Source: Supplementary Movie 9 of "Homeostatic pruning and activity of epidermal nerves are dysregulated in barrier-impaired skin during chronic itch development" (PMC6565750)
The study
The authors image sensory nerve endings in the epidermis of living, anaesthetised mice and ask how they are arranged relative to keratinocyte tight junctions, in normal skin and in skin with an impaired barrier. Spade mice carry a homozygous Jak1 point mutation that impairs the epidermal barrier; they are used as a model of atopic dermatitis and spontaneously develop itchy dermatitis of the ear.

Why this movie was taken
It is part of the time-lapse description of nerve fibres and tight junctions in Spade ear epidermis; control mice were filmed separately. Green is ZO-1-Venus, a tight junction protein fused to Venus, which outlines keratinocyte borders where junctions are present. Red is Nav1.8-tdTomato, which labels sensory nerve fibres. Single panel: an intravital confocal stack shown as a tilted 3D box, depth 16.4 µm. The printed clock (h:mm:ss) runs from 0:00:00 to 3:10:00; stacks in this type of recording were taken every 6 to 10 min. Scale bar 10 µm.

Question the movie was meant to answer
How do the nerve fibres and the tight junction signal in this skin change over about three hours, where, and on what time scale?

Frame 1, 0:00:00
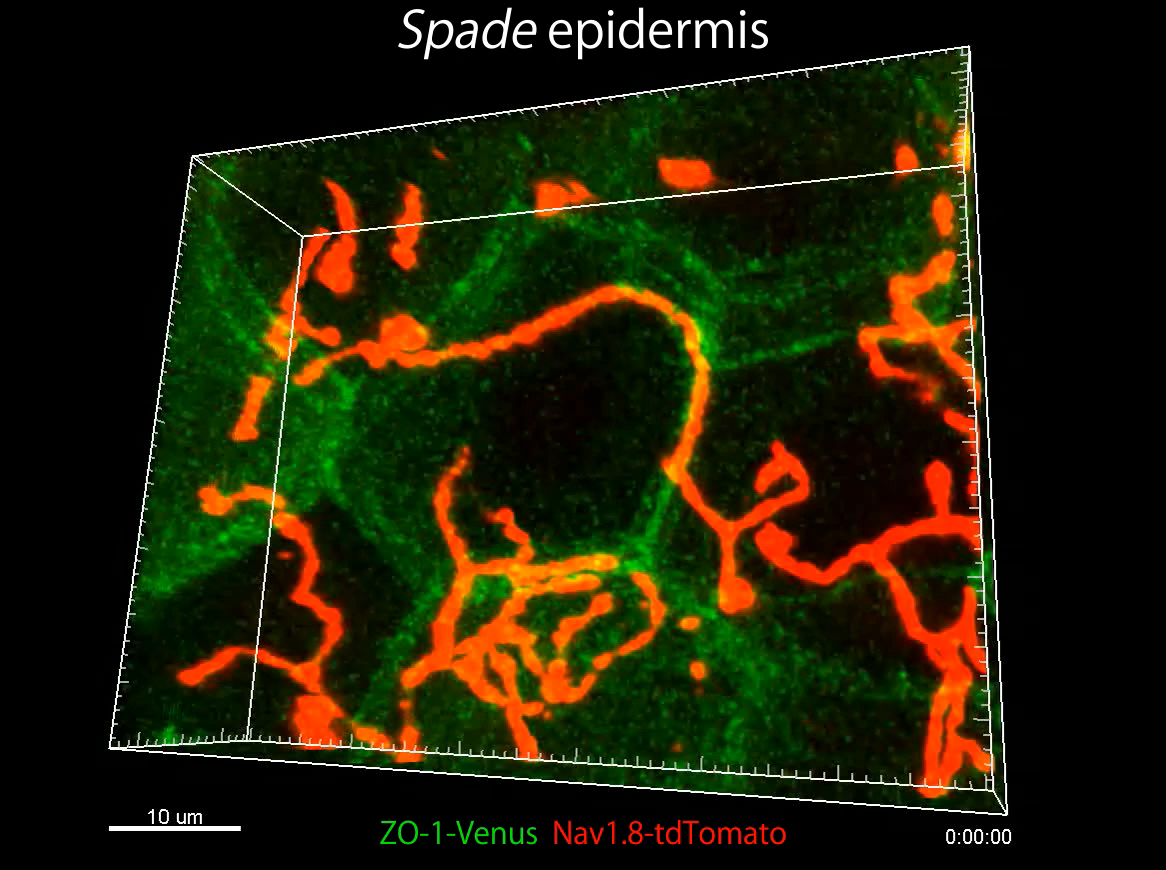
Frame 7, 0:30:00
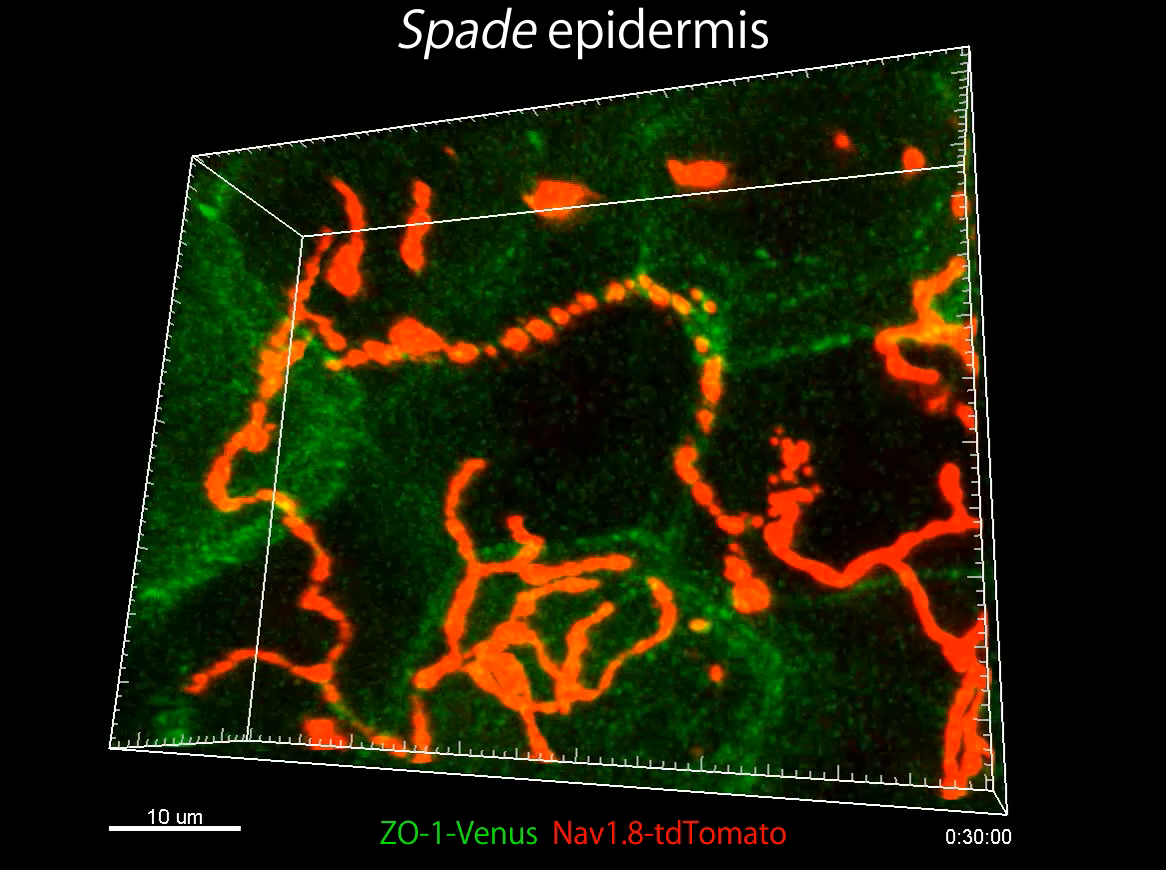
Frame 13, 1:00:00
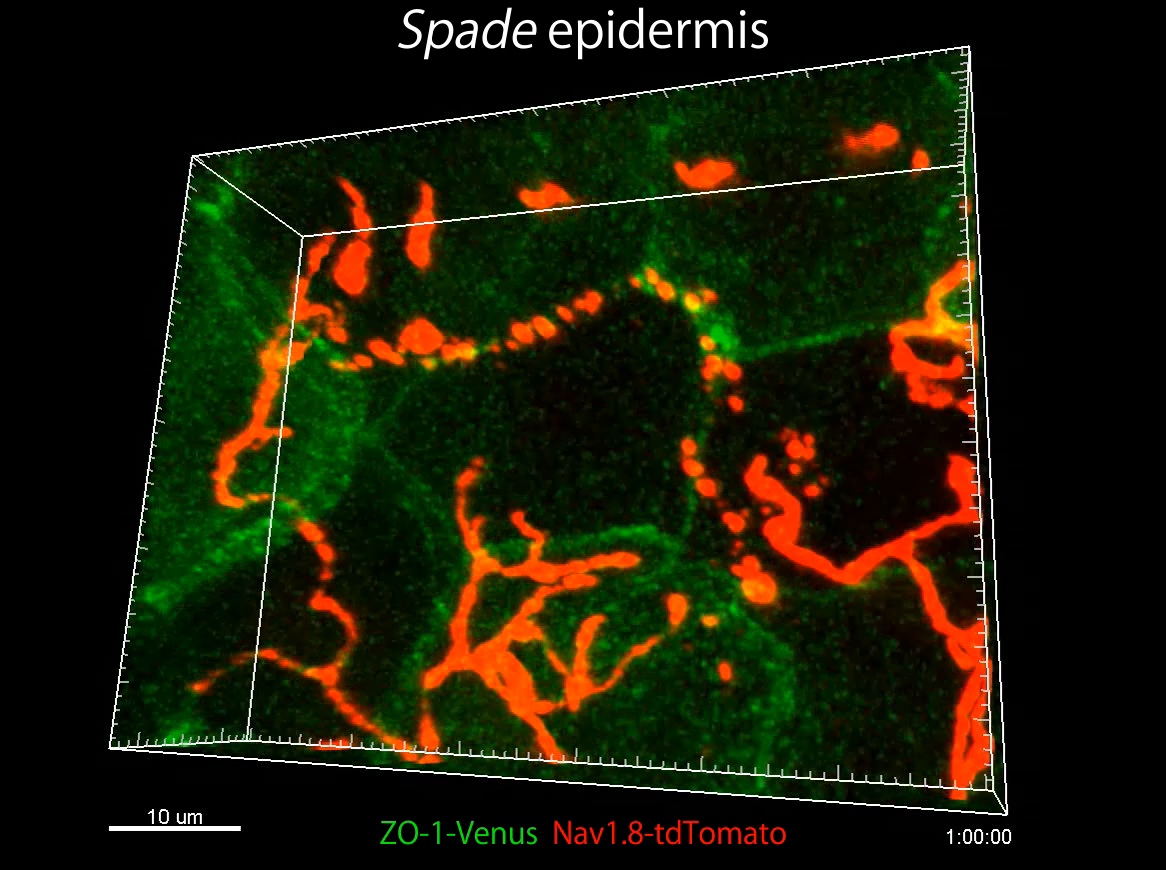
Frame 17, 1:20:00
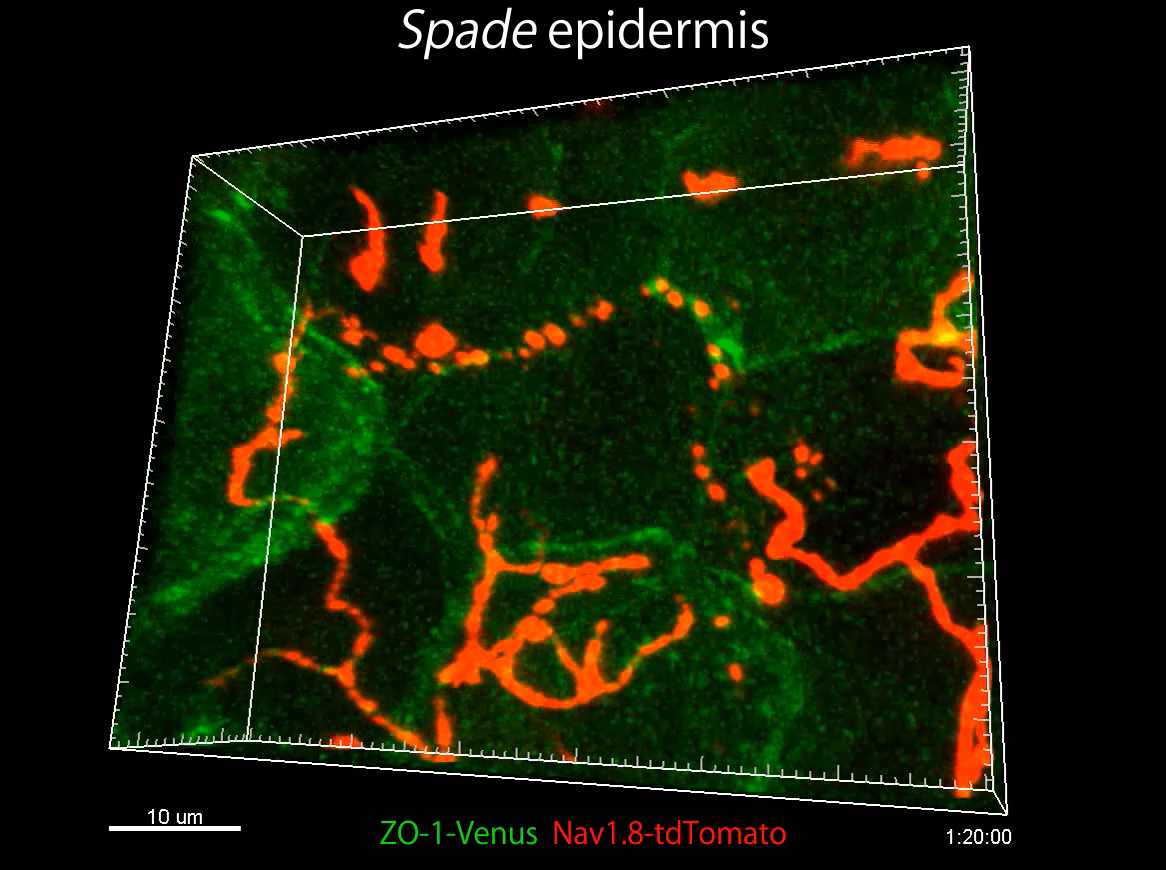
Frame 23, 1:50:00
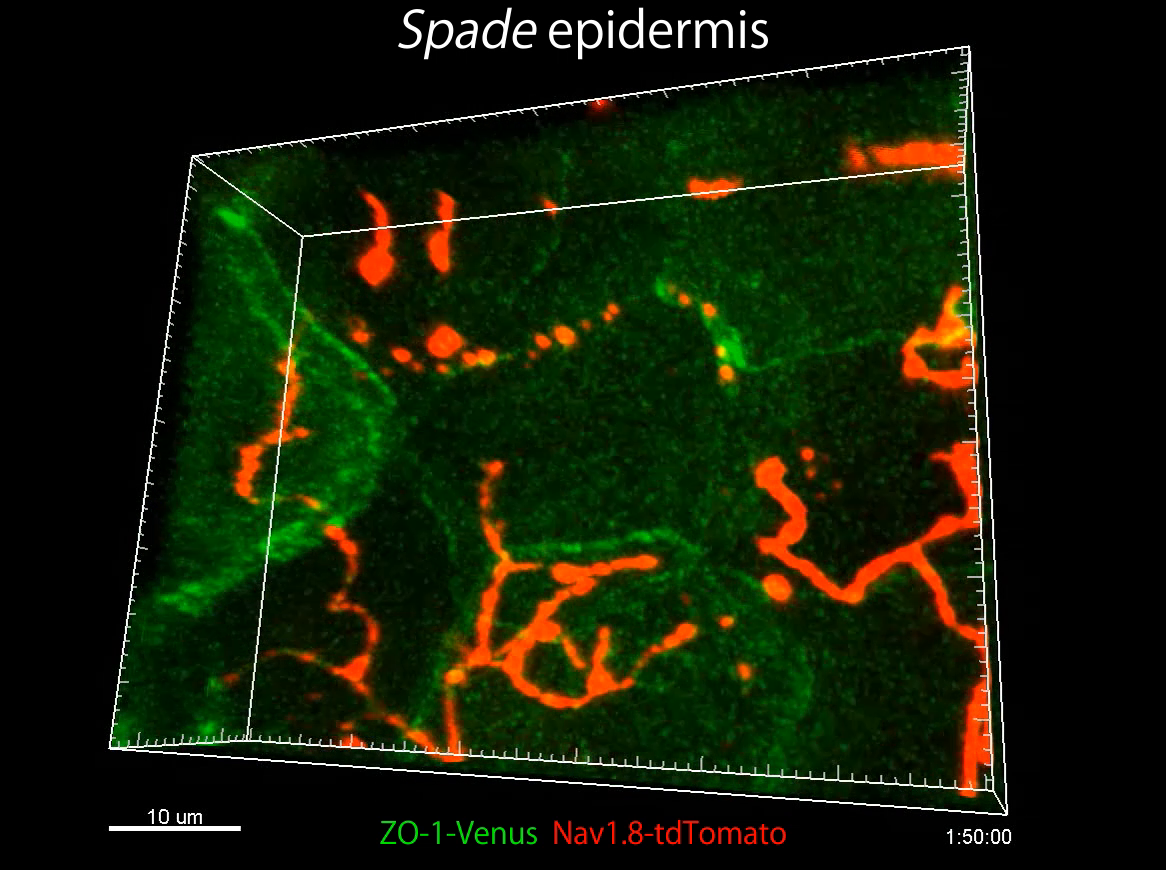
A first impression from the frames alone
A whole fibre segment breaks up in one sampling interval as the outer junction polygon fades and the inner one remains. Frames: the Nav1.8-tdTomato fibre is continuous at 0:20 and is beads along its length and in both side branches at 0:30. The outer ZO-1 arch fades between 0:20 and 1:00, and the beads end up along the remaining inner border. Neighbouring fibres survive. Established: severed axons fragment almost synchronously after a delay, and keratinocytes swap tight-junction polygons during turnover. Inference: assembly of the inner junction may have pinched off the fibre earlier, with breakup as the delayed result. Coincidence or a shared upstream event, such as cornification or a calcium rise in the dying upper cell, remains possible.

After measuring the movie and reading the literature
Stranded nerve piece shatters as old seal disappears
In one barrier-impaired mouse recording, a nerve piece that already looked free at one end broke into beads within ten minutes, in the same interval in which most of the old outer cell seal beside it was lost; the paper already shows this break-up as delayed loss of a cut-off fibre, and what cut it or set its timing is untested.

What could not be tested comes first. The movies are projections, so none shows whether the fibre lies above the new junction. The cut happened before filming. There is no calcium or cell-death reporter. Border loss in the control was judged by eye only.

As a keratinocyte crosses the epidermal barrier, a new, lower tight-junction polygon forms inside the old one, and then the old one disappears (PMC5127639). A nerve piece between the two could be stranded.

The observation holds for 1 of 1 fibre. Its red profile is flat at 0:00-0:20 (CV 0.01, no dips) and has 13 dips at 0:30 (CV 0.28); the side branches break in the same step by eye. The best-measured neighbours stay flat then, so focus, drift and rendering do not explain it. Saturation could hide earlier thinning.

Two corrections follow. The outer ZO-1 arch does not fade slowly: it reads 36, 37, 37, 14, 5 at 0:00-0:40. And the inner outline only partly remains: its bottom edge and corner persist, but its right segment, which the fibre overlies, falls 57 to 20 and is later lost.

Was the fibre already cut? Its left tip is free at 0:00, about 4 µm from the nearest trunk. Against this, in projection the piece merges with other fibres at most thresholds, and its right end nearly touches a survivor. Detachment is likely, not proved.

The paper reports the core finding. Movie 9 is titled as degradation of an offcut; Supplementary Fig. 4a and Fig. 4d outline this very fibre; the text says such offcuts persisted for more than 20 min, read as slowed pruning. Lag followed by sometimes synchronous fragmentation is known for severed axons (PMC3780720).

Left over is the coincidence with loss of the old arch. In the same Spade recording, 2 of 4 border losses examined came with beading: this fibre, and a second one beading at 1:00 as its border fell 43, 20, 8. That second fibre is not shown to be an offcut, and its bright new border appears only after the break, which speaks against cutting by that border. The other 2 of 4 left fibres whole: a crossed arc in Movie 7 and the fibre of Movie 8. In the control, beading starts at 2:18 with no border loss evident by eye.

So the coupling is not a rule. Coincidence with an intrinsic delay is the likelier reading, and a link limited to detached pieces is a weak lead from one mouse. The test is one-minute, unprojected stacks scoring offcut breakage against old-border loss and new-border onset in control and Spade skin.

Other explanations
1) Loss of the old junction, or death of the upper cell, triggers the breakup (about 15%). For, 2 of 4 Spade border losses examined: this fibre, and a second one in Movie 7 that is whole at 0:50 and beaded by eye at 1:00 while its border falls 43, 20, 8. Against, 2 of 4: a double arc falls 64, 52, 27 at 0:00-0:20 with its crossing fibre unbeaded to 1:50; in Movie 8 a double border becomes single by 1:50 and the fibre along it, though briefly uneven at 1:20, persists. Those fibres may be attached or deeper. In the control, beading starts at 2:18 (components 27 to 54) with no border loss evident by eye. The second fibre's piece count is only 1 to 3 at 1:00 with 90% in one piece, and it is not shown to be an offcut.
2) A shared upstream event, such as cornification with its roughly 60-min calcium rise, acts on both (about 20%); no reporter here.
3) An intrinsic delay after severing that happens to end when the arch is lost (about 55%); favoured because border loss is frequent and often leaves fibres whole.
4) Focus, drift, bleaching or display artefact: under 3%; neighbours are unchanged at the break.
5) Photodamage: about 5%; local, but no test available.

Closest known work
PMC6565750 (source, opened) is nearest: same fibre, same breakup, same offcut reading and delay. Left as new: only the measured coincidence, for this fibre, between the break and loss of the old arch within one 10-min step. PMC5127639 (opened, passages): ZO-1-Venus mouse ear; an interior polygon appears below, then the exterior polygon disappears. Same junction sequence; nerves not covered in the passages read. PMC3780720 (opened, passages): severed zebrafish axons show a lag and sometimes fragment synchronously within 2 min. Same kind of kinetics; no junctions. PMC10744242 (opened, passages): corneoptosis review, about 60 min of high Ca2+ then acidification; no nerve link in the passages returned. PMC7099034 and PMC13555158 came up in searches, not opened.

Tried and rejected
Global artefact: rejected, neighbour profiles flat at the break. Gradual outer-arch fade: rejected, lost mostly in one or two steps. 'The inner polygon remains' as a whole: not supported for its right segment. Movie 7 as an independent repeat of this fibre: rejected, same recording. A rule that any lost polygon fragments its fibres: rejected, 2 of 4 did not. Threshold connectivity as proof of detachment: failed, the piece merges with other fibres at most thresholds in projection. Whole-frame red area: not used, it falls steadily. Not run: plotted old and new border contrast in control Movie 6, and any side view.

